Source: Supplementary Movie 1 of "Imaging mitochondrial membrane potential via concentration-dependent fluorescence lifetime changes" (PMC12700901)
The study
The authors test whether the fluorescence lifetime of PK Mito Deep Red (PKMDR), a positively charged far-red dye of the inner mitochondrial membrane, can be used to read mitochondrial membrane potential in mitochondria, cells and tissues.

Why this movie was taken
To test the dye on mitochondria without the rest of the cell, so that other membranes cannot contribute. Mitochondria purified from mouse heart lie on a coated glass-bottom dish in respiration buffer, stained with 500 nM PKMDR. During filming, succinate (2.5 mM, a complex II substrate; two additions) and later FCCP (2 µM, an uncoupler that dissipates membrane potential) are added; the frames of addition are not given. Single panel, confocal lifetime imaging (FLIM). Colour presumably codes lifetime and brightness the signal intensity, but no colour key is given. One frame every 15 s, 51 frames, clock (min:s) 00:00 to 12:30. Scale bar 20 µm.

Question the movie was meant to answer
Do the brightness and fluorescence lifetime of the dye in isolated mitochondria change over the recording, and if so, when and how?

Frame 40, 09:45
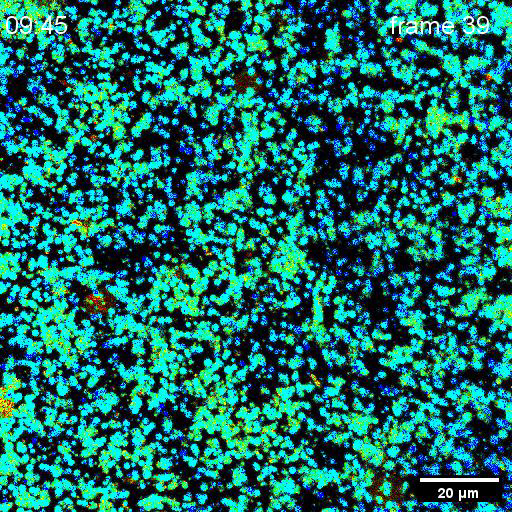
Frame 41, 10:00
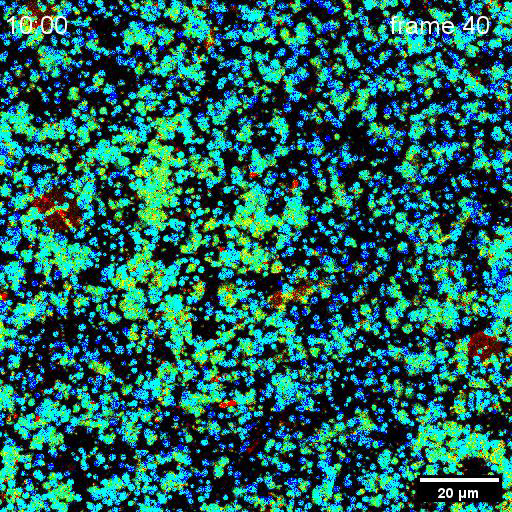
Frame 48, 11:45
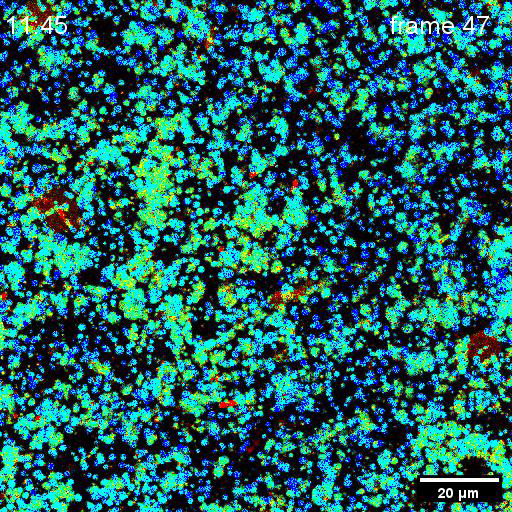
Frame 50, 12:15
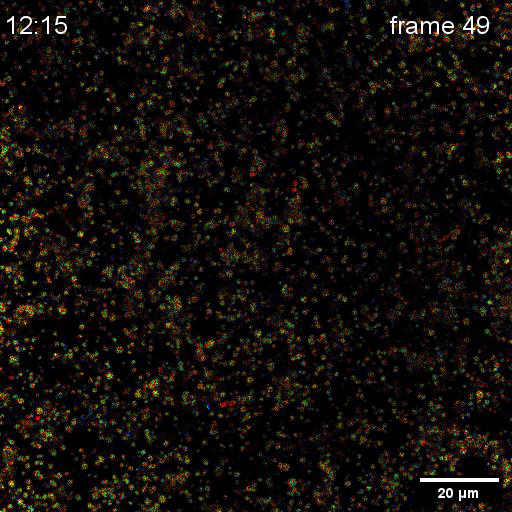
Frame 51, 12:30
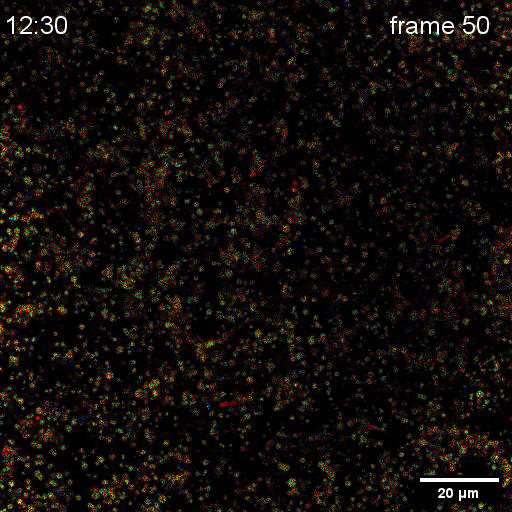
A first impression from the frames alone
Non-mitochondrial patches that did not follow the lifetime response also go dark in the terminal collapse. Seen: between 12:00 and 12:15 mitochondria lose most of their signal and lifetime reverts, but the large diffuse patches fade about as deeply and the rods dim while staying visible. Known: FCCP should release a potential-held cation from energised mitochondria and has no evident reason to clear dye from structures without a potential. Inference: part of the intensity loss is probably dilution, focus shift or direct displacement of dye, so the lifetime reversal supports depolarisation better than the dimming does. The rods offer a rough internal reference for the non-specific part. It is also possible that the patches held dye through some potential or charge of their own.

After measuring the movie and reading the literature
Long-lifetime patches also go dark after uncoupler
In one movie of purified heart mitochondria, three of three large smooth patches that keep a long dye lifetime lost over 90% of their brightness when the uncoupler was due, but similar patches had earlier brightened after succinate, so they are not a neutral reference for non-specific dye loss.

First, what cannot be tested: the movie has no vehicle addition, no FCCP without succinate, no z-stack and no raw counts, and contains one collapse. The cause of the patch dimming is therefore open.

The dimming itself is real. Three of three diffuse long-lifetime patches in the second field fall to 0.05-0.09 of their brightness by 12:15, against 0.11 for unsaturated mitochondrial pixels. Three bright rods keep 0.43 and then 0.36, but a fainter rod keeps 0.14. Counting every red object found by colour, 12 of 16 fall below 0.2. Patches and mitochondria already fall together in frame 49. The field is stationary, structures around the two larger patches stay in place, and small mitochondria do not blur. The rods rule out a simple instrument change as the whole cause. A focus effect limited to the patches is unlikely but not excluded.

The reader took patches to be structures without a potential, so that their fading measures dilution or displacement. Objects in the first field argue against that premise, with limits. Choosing red objects early, to avoid picking those that end bright, gives 12. Four stay long-lifetime to the end, and all four gain red signal, 1.6- to 3.7-fold; in three of the four the largest later step is at frame 22, when the whole field's colour is shifting fastest. That is about 90 s after the second succinate mark in Fig. 2f, so it follows the response rather than the pipetting. Against this, the other eight do not stay long-lifetime, three of the 12 lose red signal, boxes drawn by eye give weaker rises, and detrended correlation with mitochondria is absent. The field changes at 10:00, so no patch was followed from succinate to FCCP.

My reading, at about 45%, is that the patches are contaminants holding exchangeable, unquenched dye that follows the energised state of the preparation, directly or through the surrounding dye. Two differential spins without a gradient make contaminants expected. Mixing, dilution or solvent is the main rival, at about 25%.

The paper plots the whole-field drop and lifetime reversal and supports it with TMRM. I found no mention of patches or rods; in review the authors said other artefacts do not appear. The nearest paper opened, on TMRM in neurons, already shows non-mitochondrial dye pools, though FCCP-insensitive. What remains is a modest new case: these patches should not be used as a neutral background, and the lifetime reversal remains better evidence of depolarisation than the dimming.

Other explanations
1) Dilution, mixing or solvent stripping on addition: about 25%. For: gaps, patches and mitochondria fall in frame 49 while displayed lifetime does not lengthen (hue 0.500 -> 0.521); mixing could renew dye supply earlier. Against: dilution alone needs roughly tenfold; rods hardly move in frame 49; the frame-22 rise lags the addition. The frame 49 order may only be one frame averaging scans before and after addition (inference).
2) Focus shift: about 10%. For: no z-stack; patches may lie at another height. Against: mitochondria stay sharp and in register.
3) Gain, laser or display change as sole cause: under 5%. Rods cap a common factor near 2.5-fold. Display floor and compression make the last few per cent unreliable.
4) Patches washed away between frames 49 and 50: about 5%. Against: they fade in place in frame 49; neighbours stay.
5) Mitochondrial light spilling into patches: about 5%. Against: spill would turn short-lifetime; patches stay red. My control windows (0% reach 1.5-fold in red) lie partly on mitochondria whose colour shifts, so they test spill, not total brightness.
6) Direct FCCP-cation interaction: about 5%; cation-protonophore complexes are known, untested for this dye.

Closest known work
Nearest: PMC3587568 (passages opened): TMRM in neurons occupies non-mitochondrial compartments, with lifetime evidence of quenched and unquenched pools; there the non-mitochondrial rise is FCCP-insensitive. Left as new here: 3 of 3 long-lifetime patches in a purified preparation going dark with the mitochondria. PMC12700901 (source, opened): same collapse for the whole field, no separate contaminants found. PMC10795477 (passages opened): lipophilic cation in isolated mitochondria is over 90% membrane bound; no contaminant patches found. PMC3633956 (passages opened): protonophore-cation complexes; no dye clearance shown. PMC4725245 (passages opened): some safranin binds mitochondria non-specifically. PMC10627182 (passages opened): far-red cation dye follows TMRM after FCCP. PMC10917768 (search listing only): dye enrichment outside mitochondria.

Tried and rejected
Detrended patch-mitochondria correlation: none (0.21, 0.01, -0.15). Boxes chosen by eye gave weaker rises than colour masks: red 26>53, 60>93, and 37>47 for the third; the second (1.56-fold) lies between the 95th and 99th percentiles of gap controls (1.31, 1.93). 'Step at the addition' withdrawn: the largest step is at frame 22, about 90 s after the second mark. Eight of 12 early-chosen objects do not stay long-lifetime, including the left-edge patch and the rod near (314,381). Rods as a uniform reference: rejected, retention 0.14-0.46. Front across frame 49: no top-bottom gradient, slight left-right one, 0.89 to 0.82. Intensity falling before lifetime as a finding: dropped, frame averaging suffices.

